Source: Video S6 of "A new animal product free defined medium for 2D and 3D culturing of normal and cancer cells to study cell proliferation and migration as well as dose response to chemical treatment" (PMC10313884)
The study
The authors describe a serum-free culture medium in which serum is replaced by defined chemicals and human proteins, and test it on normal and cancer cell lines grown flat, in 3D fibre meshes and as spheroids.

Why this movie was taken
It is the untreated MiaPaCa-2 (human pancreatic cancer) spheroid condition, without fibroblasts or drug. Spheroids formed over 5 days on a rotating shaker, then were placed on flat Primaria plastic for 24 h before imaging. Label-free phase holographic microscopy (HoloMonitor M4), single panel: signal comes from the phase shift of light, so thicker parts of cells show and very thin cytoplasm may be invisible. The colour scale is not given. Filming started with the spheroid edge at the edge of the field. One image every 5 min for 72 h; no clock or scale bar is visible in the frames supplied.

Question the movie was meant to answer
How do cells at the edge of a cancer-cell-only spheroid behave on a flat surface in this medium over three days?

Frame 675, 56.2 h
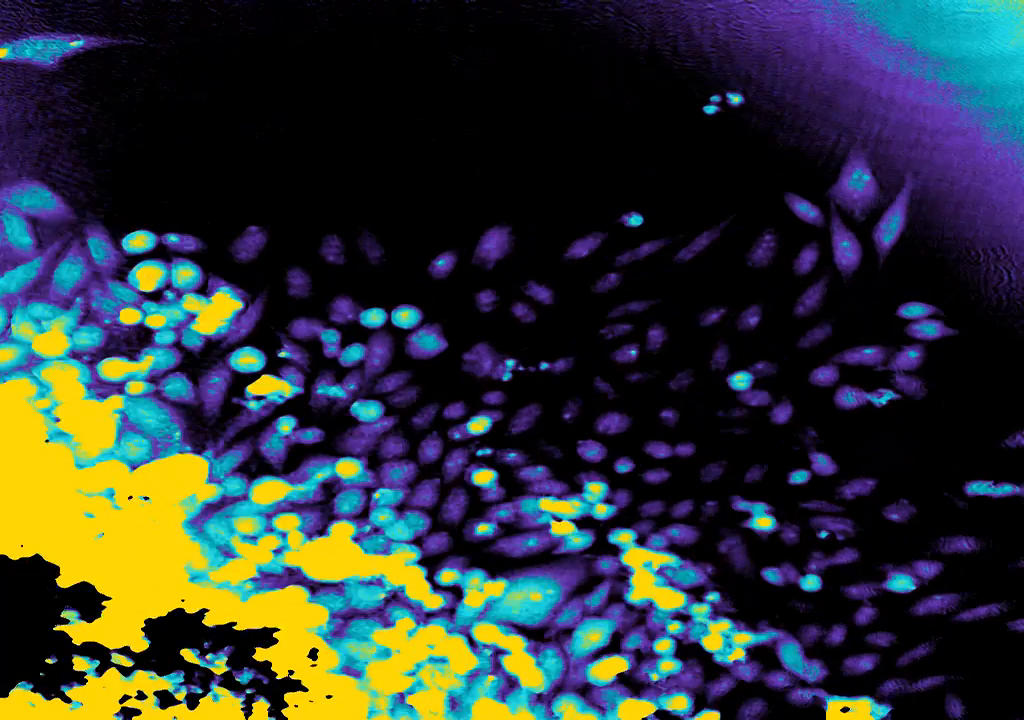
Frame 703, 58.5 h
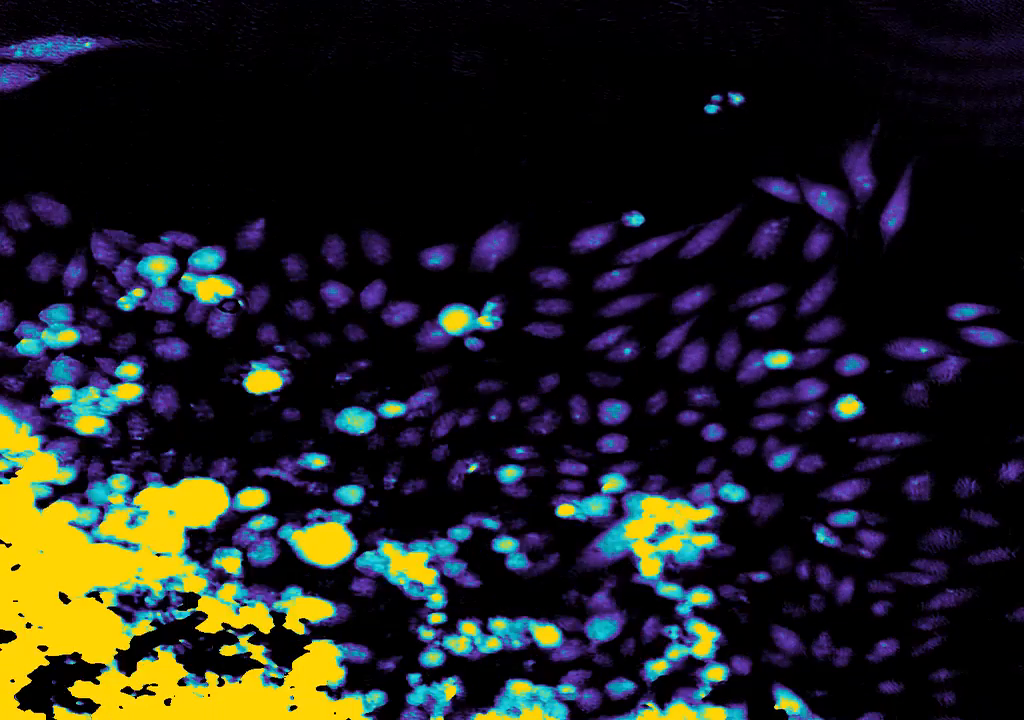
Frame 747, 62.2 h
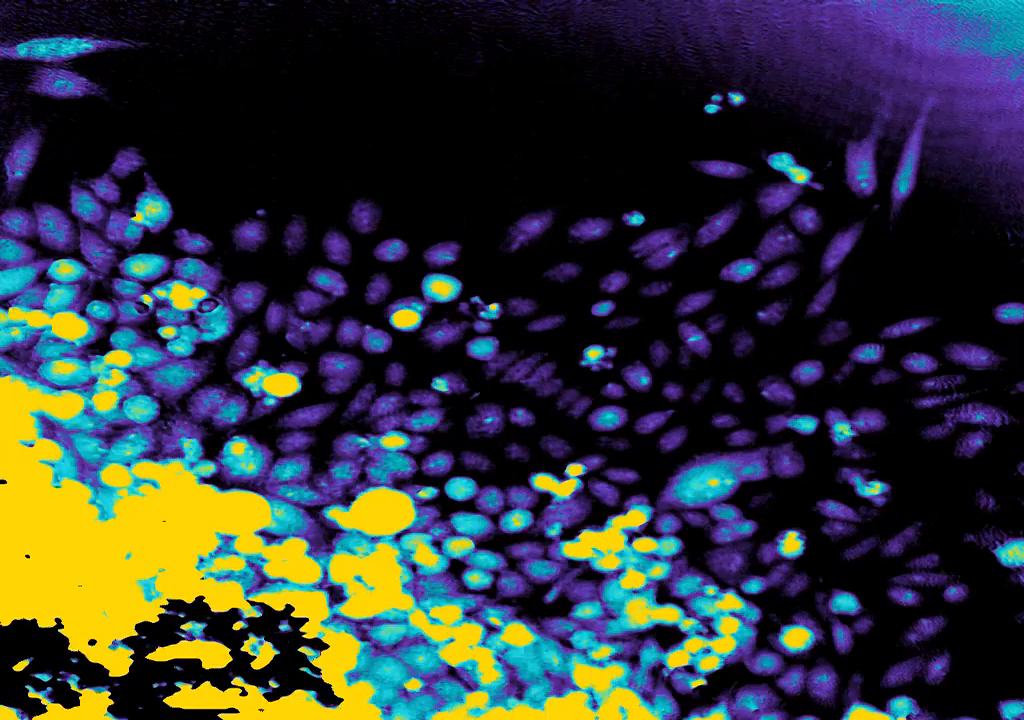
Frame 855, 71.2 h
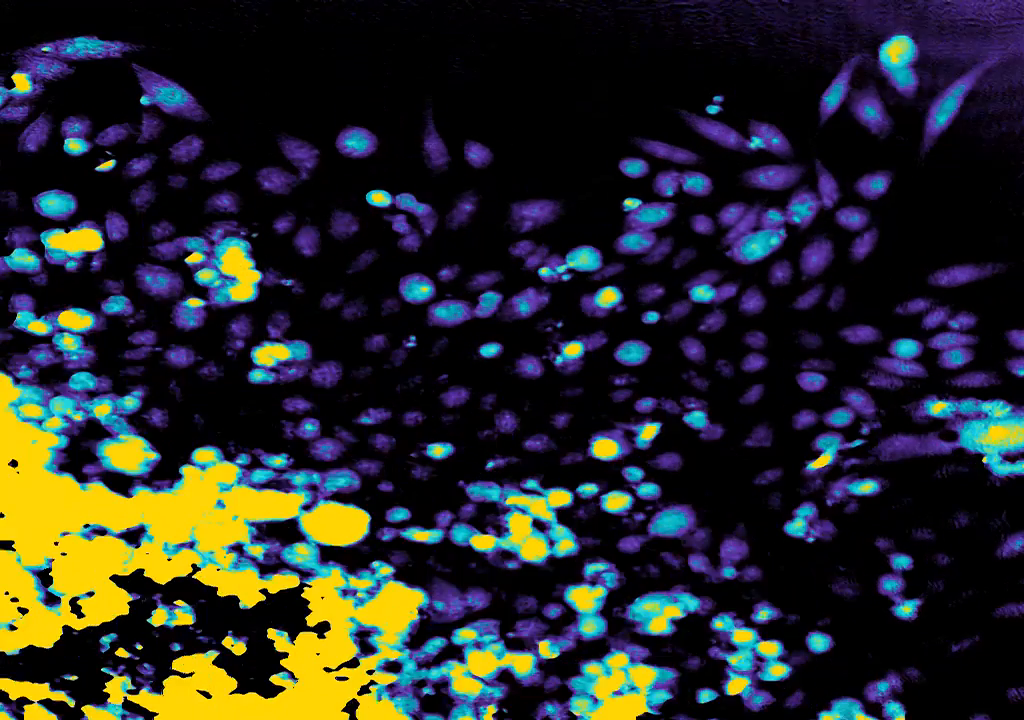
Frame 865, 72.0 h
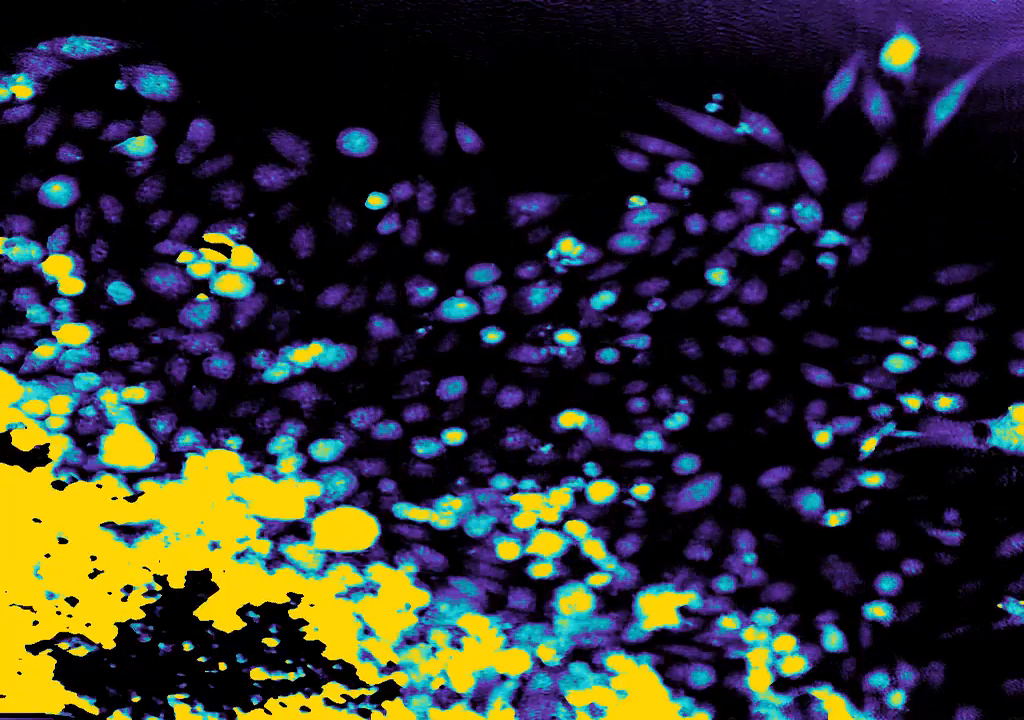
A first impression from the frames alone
A second oversized flat cell beside the spheroid appears to round into one large thick mass at the end. Seen: a broad, thin, textured cell-like area much larger than its neighbours lies against the spheroid from about 62 h and is clear at 63.8, 65.8, 67.8 and 69.9 h. By 71.2 h a single large, thick, rounded body occupies that place, and at 72.0 h it is still thick, with a tapered extension pointing away from the spheroid. The notes do not report it. Established: cultured cells round when they enter mitosis, detach or begin to die. Inference: a giant, perhaps polyploid, cell may be entering mitosis or retracting. Spheroid material or a clump sliding over the flat cell would look similar, and the baseline also changes between 69.9 and 71.2 h.

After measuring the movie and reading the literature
Giant flat cancer cell rounds up, fate unseen
One unusually large flat cancer cell beside a tumour spheroid pulls itself into a thick ball within about 40 minutes near the end of the film; it may be starting to divide, but filming stops before its fate is known.

What could not be tested comes first. There is no nuclear label, the film ends 70-75 min after rounding begins, and the display is saturated, so mitosis, polyploidy and dry mass are all untested. The target does not divide on film.

What is seen is one event in one cell. A very large flat cell sits in the notch between spheroid and outgrowth from about 63.2 h, a little later than the reader's start. At frame 849 (70.7 h) it is still flat. By 857 (71.3 h) it is a smooth thick ball, and stays thick to the end. In 9 of 9 kept frames no other thick body enters, and the flat margins withdraw around the cell. The baseline shifts at the same time, but first in the opposite direction: saturation elsewhere falls from 98,033 to 64,961 px while the cell's footprint goes from 0.04 to 0.32 saturated. Later brightening, 857-863, coincides with a baseline rise and counts for less. The tapered extension is a neighbour that was there already.

The ball covers 1650-1916 px against a median of 627 px for ten ordinary dividing cells. That suggests four to five times the volume if shapes are alike.

Is this mitosis? One large leader cell rounds at the same speed, shows a plate-like bar and becomes two (1 of 1). One other giant flat cell rounds, waits two hours, breaks into lobes and seems to re-gather. Neither of the 2 giant flat-to-round cells divides cleanly. More generally, of 30 rounding events viewed only 11 clearly divide; of the 9 largest, 5. A third giant, already round, stretches and re-rounds, and one large migrating cell stays flat for about 17 h. So mitotic entry is a modest favourite, about 0.55, with detachment, stress or death close behind.

In two other movies, sampled, no such event was seen (0 of 2). The source paper uses these films for migration; its passages, Fig. 5 and the supplement text show nothing on giant cells. The nearest opened paper, PMC9957731, already proves with labels that giant cancer cells enter mitosis and may not separate. What remains here is an unlabelled, unfinished example in another tumour line. The rounding is real; its meaning is open. A nuclear label and a few more hours of filming would settle it.

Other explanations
1) Detachment, stress or death-related rounding: about 0.38. For: 19 of 30 viewed rounding events show no clear division; giant round bodies in this film stay thick for hours; the break-up of the second giant could be blebbing or death. Against: smooth outline and no obvious debris in the last 70 min; speed matches the leader cell's known mitosis.
2) Thick material or a clump sliding over the flat cell: about 0.04. For: thick material lies alongside and frames are 10 min apart. Against: none enters in 9 of 9 frames; margins retract around the cell and small ordinary cells are left in the vacated area.
3) Baseline or phase-unwrapping artefact: about 0.03. For: baseline jumps; 857-863 brightening coincides with a baseline rise. Against: initial thickening runs opposite to the baseline, outline shrinks, and the change persists at 865.
4) Multinucleate or fused giant rather than one large nucleus: not excluded; concerns origin, not rounding.
5) Fibroblast: unlikely, none was added in this condition.

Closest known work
Nearest opened: PMC9957731 (passages). Long imaging of ovarian carcinoma organoids: giant cells reach metaphase, go through multipolar nuclear division without cytokinesis and persist as giants. Same in kind: giant cells entering mitosis without separating. Differs: ovarian, labelled nuclei and spindles, proven mitosis. Left as new here: only an unlabelled instance in a MiaPaCa-2 spheroid outgrowth in serum-free medium, with mitosis unproven.
PMC6721694 (opened, passages): polyploid MGC-803 and MCF-7 cells from slippage, failed cytokinesis or fusion divide in two or more, or die; spontaneous cases in controls are included. Differs: heat stress, other lines, flat culture.
PMC5177773 (not opened, abstract): paclitaxel-induced giant cell cycle in ovarian cancer cells.
PMC13325660 (not opened, abstract): spontaneous viable multipolar mitosis.
Searches on MiaPaCa-2 giants found no matching live-imaging paper; titles and abstracts only.

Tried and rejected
Rounding as proof of mitosis: rejected, since only 11 of 30 viewed rounding events clearly divide; that list is a biased sample, mixing debris and passing bodies, and the remaining 36 of 66 were not viewed. Giants as a class that round: rejected; one large migrating cell stayed flat through at least frames 641-841 (about 17 h). Persistence of the second giant as one body: tracker is consistent in 651-771 (inscribed radius 20-22 px) but lost it afterwards; later presence rests on viewing, and identity through the break-up at 613-645 is uncertain because pieces touch neighbours. Areas after 857: not used, neighbour merged. Tripolar reading of the triangular shape at 865: rejected, the corner is where the neighbour attaches. Dry mass: not measurable from this display.

